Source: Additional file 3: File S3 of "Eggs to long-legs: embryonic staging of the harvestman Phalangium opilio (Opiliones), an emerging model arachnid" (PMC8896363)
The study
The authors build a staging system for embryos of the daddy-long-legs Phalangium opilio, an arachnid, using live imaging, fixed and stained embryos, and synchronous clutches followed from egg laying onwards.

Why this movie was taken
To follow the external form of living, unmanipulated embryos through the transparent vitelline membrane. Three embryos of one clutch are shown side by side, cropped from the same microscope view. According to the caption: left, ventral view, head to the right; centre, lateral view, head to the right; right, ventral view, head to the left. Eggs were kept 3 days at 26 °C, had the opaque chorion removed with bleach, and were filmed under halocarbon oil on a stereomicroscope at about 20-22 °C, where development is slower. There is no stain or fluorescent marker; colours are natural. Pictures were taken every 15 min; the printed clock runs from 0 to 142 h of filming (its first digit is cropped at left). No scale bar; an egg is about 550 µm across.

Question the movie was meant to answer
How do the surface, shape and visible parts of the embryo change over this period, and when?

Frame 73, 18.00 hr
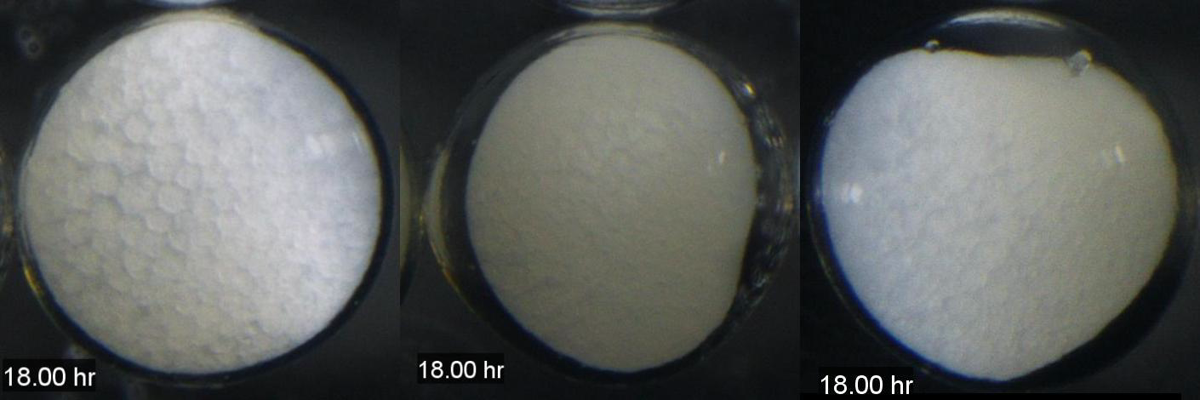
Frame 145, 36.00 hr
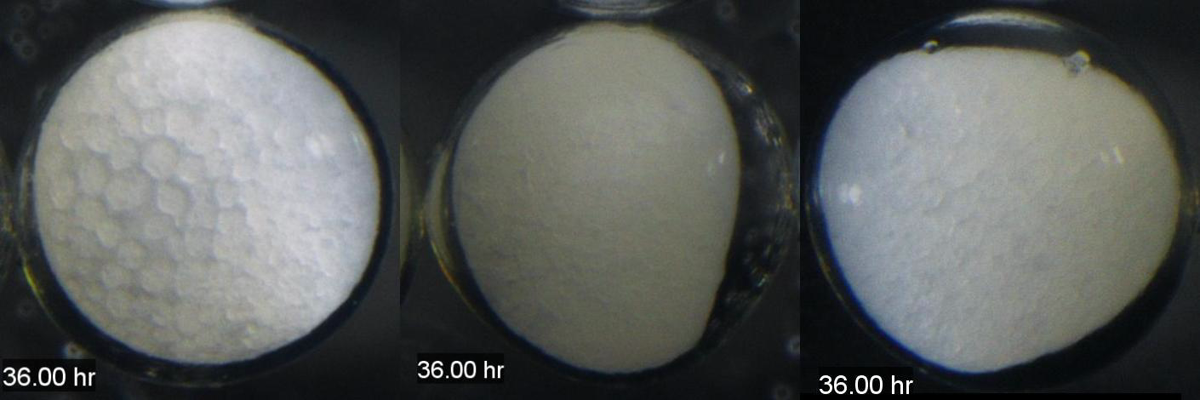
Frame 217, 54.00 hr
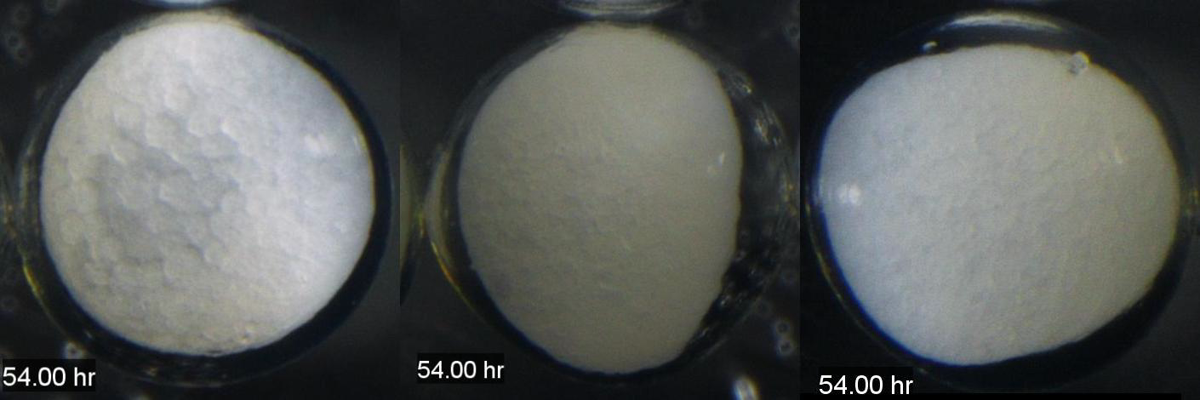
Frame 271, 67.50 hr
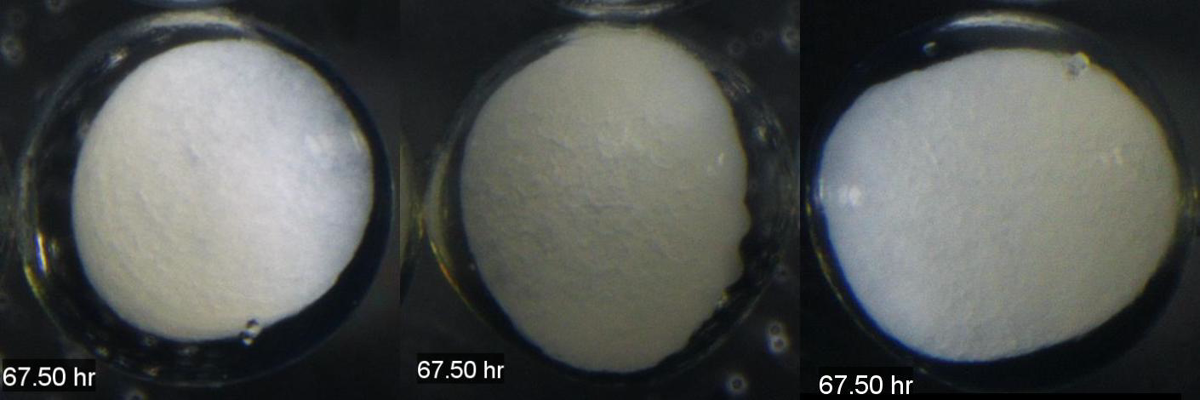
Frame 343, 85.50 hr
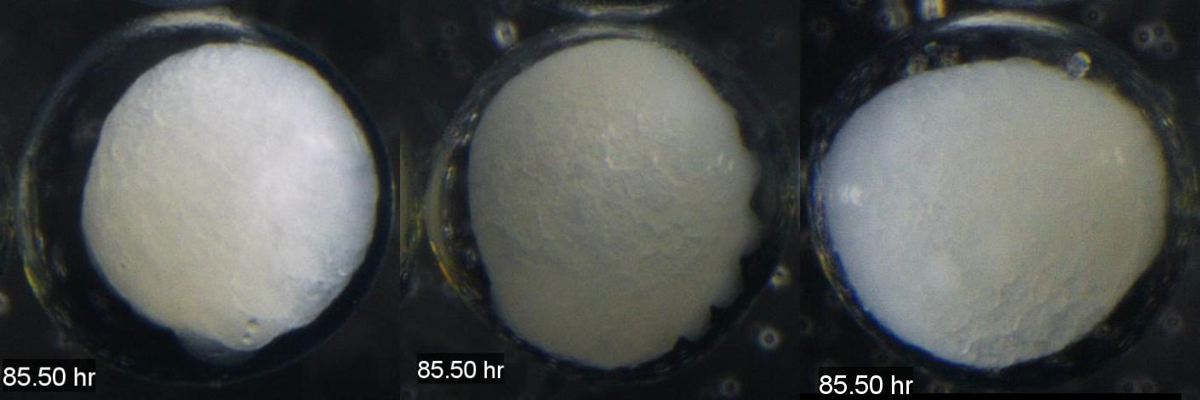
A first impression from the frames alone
A sharply edged dull area opens among the large domes, then closes several hours later; the notes may have cell and yolk the wrong way round. The frames show dull, low ground appearing between domes at about 40 h and joining into one scalloped, well-bounded patch by 52-57 h. Only a small remnant is left by 61 h and a pit by 67.5 h. Opening is slow and closing is faster. The patch border follows dome outlines, and by 57 h the domes inside it look flatter and duller than those outside. The notes treat the domes as exposed yolk. The opposite is also possible: the domes could be large surface cells, and the dull ground bare yolk or a very thin layer between cells that have pulled apart. The domes inside would then be sinking or flattening before a sheet closes over them. In arachnids generally, surface cells rearrange and some internalise when embryonic tissue forms. A transient discontinuity in the surface layer is my inference.

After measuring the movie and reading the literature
Dull patch opens, then closes, on harvestman embryo
In one of three harvestman eggs filmed side by side, a dull patch of surface widens between bulging lumps for about a day and then vanishes within about 15 hours, as the tissue there shrinks in area and also brightens.

What cannot be tested comes first: this film has no label and no section, so the cell layer over the dull ground could be thin, broken or intact.

A living harvestman egg starts with a surface of rounded domes. In the left egg, 1 of 3 in this movie, dull low ground appears between central domes from about 30 h, joins into one scalloped patch widest near 48-49 h, and is gone by about 66 h apart from a small pit. The observation stands. None of the three eggs in File S4 shows it, so the count is 1 of 6, although most of those show other faces.

Opening is a local spreading. All three rings placed on the patch and carried by optical flow grew 1.2-1.3-fold between 36 and 51 h. Five of six rings elsewhere on the egg did not; one near the lower edge grew 1.15-fold, so expansion is not unique to the patch. From 51 to 66 h all three patch rings, and five of six others, shrank to about a third to three fifths. Correcting for a curved surface hardly changes the patch values.

Closing is more than contraction. Inside the tracked tissue, the dull share fell from 40% to 1% by 61 h while area fell only to 63%. The ground must also have brightened, thickened or been covered. This contradicts my earlier reading, and it gives partial support to the first reader's idea of a closing sheet. A 3 px slip at 58 h coincides with the steepest step, so exact timing of that step is unsafe.

The first reader's other idea, that the domes are surface cells, is less likely. Stained stage 4 embryos have one layer of small nuclei around the yolk globules, with larger, evenly spaced nuclei beneath. Domes are about 36-41 um apart (rescaled), near my by-eye spacing of the deep nuclei (34 um) and far above that of surface nuclei (9 um). Yolk bodies under a cell layer fit best; this is inference across embryos.

The paper prints this embryo at 50 h with the patch visible, calls it 'undergoing cell movements', and cites it for the horseshoe. It does not describe the opening and closing. The horseshoe persists as a growth zone, unlike the patch, but I could not place the patch on the body because tracking failed. The nearest mechanism in print is spider germ-disc condensation (PMC4982120). What is left as new is a time course in one embryo. Sections of clutch-mates at the widest point, or live membrane labels, would decide between thinning, parting and overgrowth.

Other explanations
1. Neighbouring tissue grows over the patch (first reader's closing sheet), about 12% as the main process. For: dull fraction falls from 0.40 to 0.01 while area falls only to 63%, and dome outlines vanish near the border. Against: domes and border drift together (kymograph) and patch rings contract strongly. A smaller share of overgrowth is not excluded.
2. Domes are large surface cells pulling apart to bare yolk, about 12%. For: early spider blastoderm cells are large and yolk-filled (PMC4982120); the patch expands. Against: a layer of small nuclei at stage 4, and dome spacing like that of deep nuclei.
3. Hollow of the posterior horseshoe, about 10%. For: the paper cites Fig. 2B for the horseshoe, and its centre is sparse. Against: the horseshoe persists as the growth zone at stage 6 (Fig. 5A), while this patch closes. Position is undecided because tracking to limb stages failed (10 px error on a 12 px ring).
4. Individual variation, bleach damage or yolk settling, about 8%. For: 1 of 6 embryos. Against: this embryo goes on to form limbs.
5. Lighting or focus artefact, about 3%. For: a slip at 58 h and some brightening off the patch. Against: steady references and tissue-bound motion.

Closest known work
Nearest: PMC8896363 (opened, source). Same embryo; the patch is printed in Fig. 2B. Left as new: only its time course and local expansion, in one embryo.
PMC4982120 (opened): spider germ disc forms by condensation of a continuous blastoderm while outside cells flatten and enlarge. Same: linked contraction and expansion. Differs: spider, cell-level labels; there the stretched cells stay outside the germ disc, here the stretched ground itself contracts.
PMC4618530 (opened, passages): spider gastrulation and the thinned dorsal field. Differs: the dorsal field expands and lies dorsally.
PMC9574639 (opened, passages): review stating that harvestmen have a germ disc, contra-orbital region and dorsal field, citing Holm 1947 and Moritz 1957. No transient ventral patch in the passages read. The older monographs were not accessible and may describe it.

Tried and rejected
My first draft claimed that remaining dull ground keeps its contrast, so the patch is drawn in rather than faded. That was circular, because the mask picks only dull pixels; the tracked-tissue test went against it, and the claim is withdrawn. Brightness inside the tracked ring against its surround was near zero until 59 h and uninformative, because both contained dull ground.
A whole-egg dull measure was contaminated by the shaded right shoulder. The scale remark printed in a check (275 px) was wrong; 370 px is used. Tracking the pit to limb stages failed. S4 dullness stayed at or below 0.4% of each egg. Other searches gave nothing closer.

